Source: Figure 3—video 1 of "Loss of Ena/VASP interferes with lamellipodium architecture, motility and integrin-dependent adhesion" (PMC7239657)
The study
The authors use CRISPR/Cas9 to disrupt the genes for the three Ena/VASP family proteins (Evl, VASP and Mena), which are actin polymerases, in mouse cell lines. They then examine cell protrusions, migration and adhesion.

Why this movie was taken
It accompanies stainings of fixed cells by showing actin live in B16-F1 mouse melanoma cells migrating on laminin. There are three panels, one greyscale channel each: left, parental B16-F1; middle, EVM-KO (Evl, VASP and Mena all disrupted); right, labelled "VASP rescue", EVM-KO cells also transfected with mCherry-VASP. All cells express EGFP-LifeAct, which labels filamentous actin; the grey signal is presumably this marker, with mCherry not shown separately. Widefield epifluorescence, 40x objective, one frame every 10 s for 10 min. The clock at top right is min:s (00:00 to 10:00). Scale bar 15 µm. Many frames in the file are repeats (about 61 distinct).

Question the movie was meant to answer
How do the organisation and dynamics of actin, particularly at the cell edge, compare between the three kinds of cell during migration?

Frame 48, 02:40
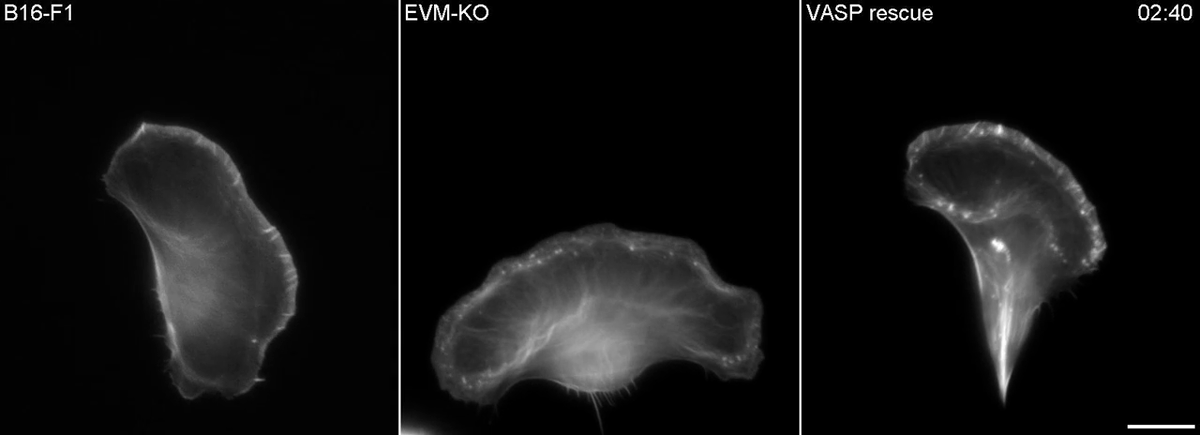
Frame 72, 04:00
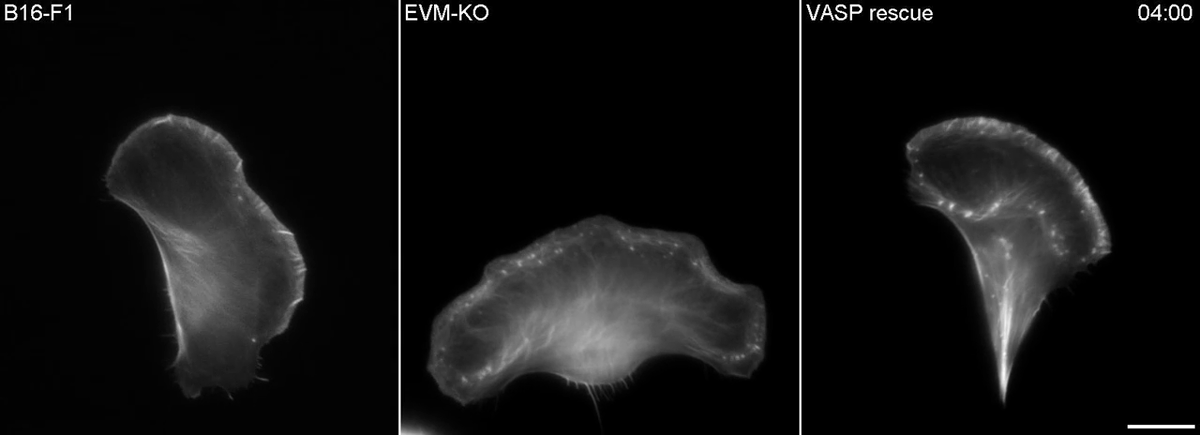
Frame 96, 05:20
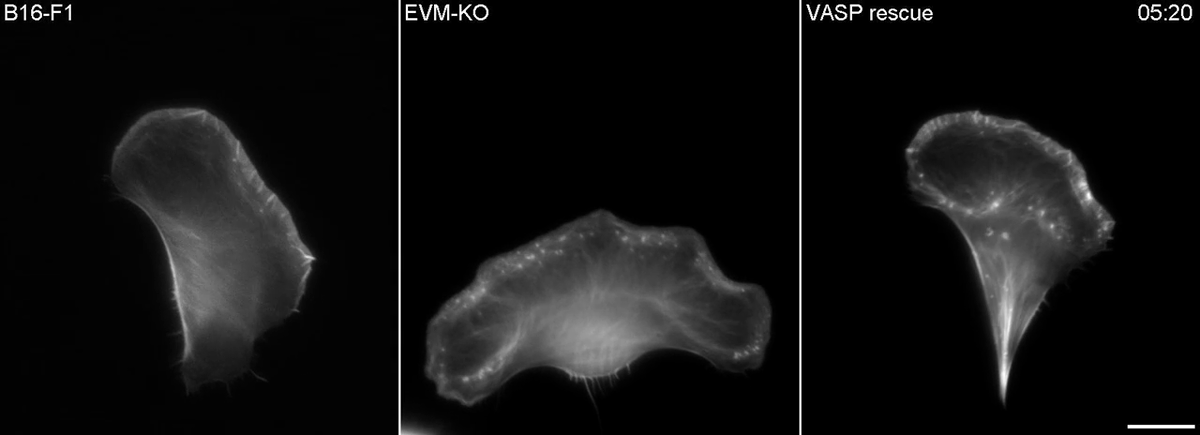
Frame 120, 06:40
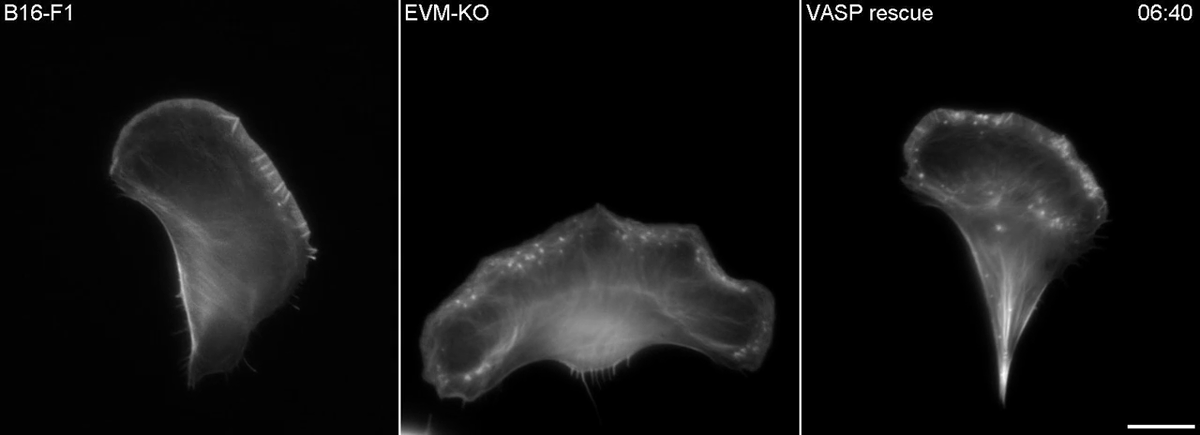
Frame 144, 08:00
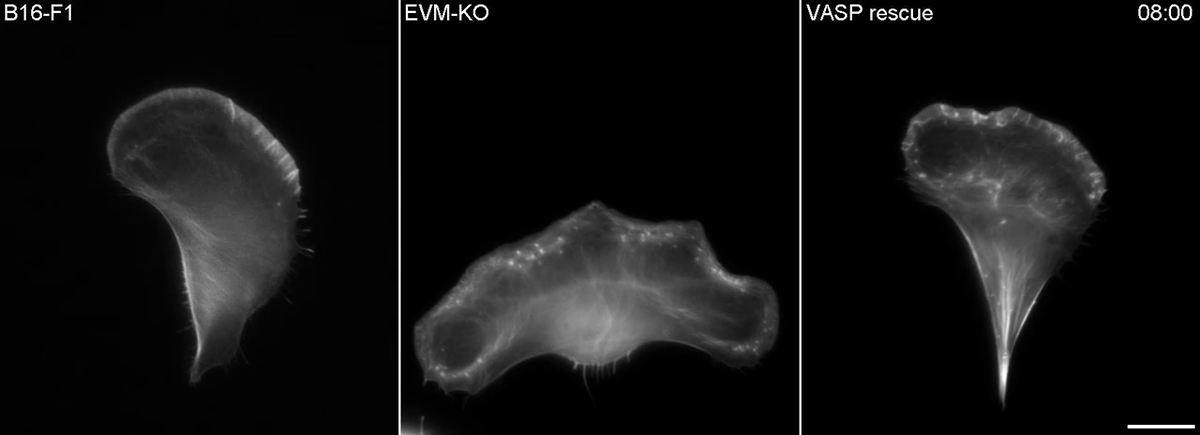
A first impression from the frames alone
One bright oblique actin bundle appears to travel about 25 µm along the leading edge for some five minutes, then meets a partner and reverses. Seen: linking the frames, the bright spike that lies along the edge by 02:00 slides over the crest at a fairly steady pace, passes 04:00 and 05:20, and reaches the V at 06:40. I estimate 20-25 µm along the edge, or about 5 µm/min, several times the local protrusion rate. After the pair appears to fuse near 07:20, the joint bundle stands upright, leans the other way and drifts slowly back toward the crest until about 09:00. The notes treat these as separate short movements. Known: tilt combined with tip growth and retrograde flow can move a bundle sideways. Inference: fusion may act as a steering event, with the merged bundle's tilt, and so its drift direction, set by both partners. Its long life suggests a tip complex that keeps polymerising while nearly flat against the membrane.

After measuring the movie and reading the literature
Sliding actin bundle merges, then turns back
In one crawling mouse melanoma cell, a tilted actin bundle slid about 30 µm along the front edge, merging with smaller bundles on the way, and after one more merger it leaned the other way and slid back.

What cannot be shown comes first. There is one parental LifeAct cell, one long run and one full reversal. No tip marker, bleaching or perturbation is available, so the cause of the turn and the identity of the tip across mergers are untested.

B16-F1 lamellipodia contain microspikes, actin bundles embedded in the sheet. The first reader proposed that one travels far along the edge and reverses after fusing with another. At 10 s resolution this is seen. The tip covers 30 µm of edge at 5.8 µm/min, turns at about 430-440 s and returns at 5.1 µm/min until the movie ends. The run is longer, and the return faster and longer-lasting, than the reader estimated. Static dots under the cell stay within 1 px, excluding drift.

The bundle is not a lone traveller. By eye it meets other microspikes at about 70-90, 150, 240, 275, 330 and 400-430 s, forming Vs that close. At 120-140 s the tip jumps to a neighbour, so a partial relay is real. 'One long-lived tip complex' is therefore not supported.

Tilt agrees with drift in sign in both legs, and in the fascin movie in 91/104 and 42/48 windows. It fails as a finer predictor: within a leg r is 0.25 and 0.18, and in the LifeAct panels the pooled test failed (4/6 and 6/13 signs). The paper's assembly rate, about 4.2 µm/min, would need leans of 50-54 degrees against 41-57 measured; that is inference.

Fusion as a steering event rests on one reversal. Of six mergers scored automatically in the fascin movie none reversed the survivor. None of 52 fascin tracks reversed at all, but the tracker also missed the known reversal, so that null is weak. An apparent rule, that dim partners are absorbed and an equal one turns the bundle, did not survive: jittering the hand-placed arms makes the ranges overlap, and one fascin merger contradicts it.

The source paper mentions lateral microspike flow in its Introduction; the passages and figures opened (Figs 3, 3-figsupp1, 4, 4-figsupp1, 5) do not report these dynamics. The kind is known. Lateral filopodia in B16F1 on laminin merge and change direction (PMC2910478), and fusion in fibroblasts gives a pause, a new angle and a new velocity (PMC7296148). What remains new is one clean, long example.

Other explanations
1. Relay of bundles seen as one: about 15% as the whole explanation, partly true. For: the tip speeds to 8.8 µm/min at 140 s as it meets a neighbour, with a kymograph break there. Against: an oblique arm is visible in nearly every zoomed frame. 
2. Bundle follows a moving corner of the edge: about 10%. For: the tip sits at a corner. Against: tilt flips with direction. Cause and effect between corner and bundle not separated. 
3. Reversal coincidental to fusion: about 30%. For: one event only; 6 automatic mergers in fascin parental, 0 reversed the survivor, mean speed change 1.03 against 0.64 µm/min at any time, not tested for significance; post-merger velocity lay between the partners in 3 of 6. Against: timing, and 0 of 52 fascin tracks reverse spontaneously (weak). 
4. Artefact (repeats, drift, segmentation): under 2%; repeats removed, two segmentations agree on speed, static dots fixed within 1 px.

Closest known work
Nearest: PMC2910478 (passages opened). Same: B16F1 on laminin; lateral filopodia oblique to the edge move along it, merge and change direction; its introduction cites rapid direction changes and frequent collision and fusion. Differs: 30 s frames; in the passages read, no single tip followed through serial mergers, and reversal is not tied to a merger. 
PMC7296148 (passages opened). Same: lateral speed = retrograde speed x tan(tilt); zipper fusion, 30 s pause in one example, then new angle and velocity. Differs: spread disk-shaped fibroblasts; no explicit reversal after a long run in the passages read. 
PMC8553091 (passages opened): simulated microspikes merge into inverted Y shapes. 
Oldenbourg 2000 and Svitkina 2003: not opened, known only through citations. 
Left as new: one well-resolved example of a long run through serial mergers ending in reversal at a merger.

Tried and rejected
First tilt measure: many missing values and one nonsense normal velocity (-45 µm/min at 480 s); redone. The ray tilt shows a fixed second lobe near +-55 degrees from the edge itself and its jumps near the mergers are unreliable. LifeAct tilt-velocity regression failed; the script then stopped at main EVM-KO with fewer than two usable windows. Automatic mergers: 6 in fascin parental, 0 in the other three panels, missing mergers visible by eye, so its null does not count. Automatic reversals: 0 in every panel, including the known one in main parental, so the positive control failed there. EVM-KO panels: 0 tracks of 100 s or longer, though faint vertical streaks are visible in the LifeAct EVM-KO kymograph. Brightness-decides-outcome: not robust to jitter and contradicted by one fascin merger.

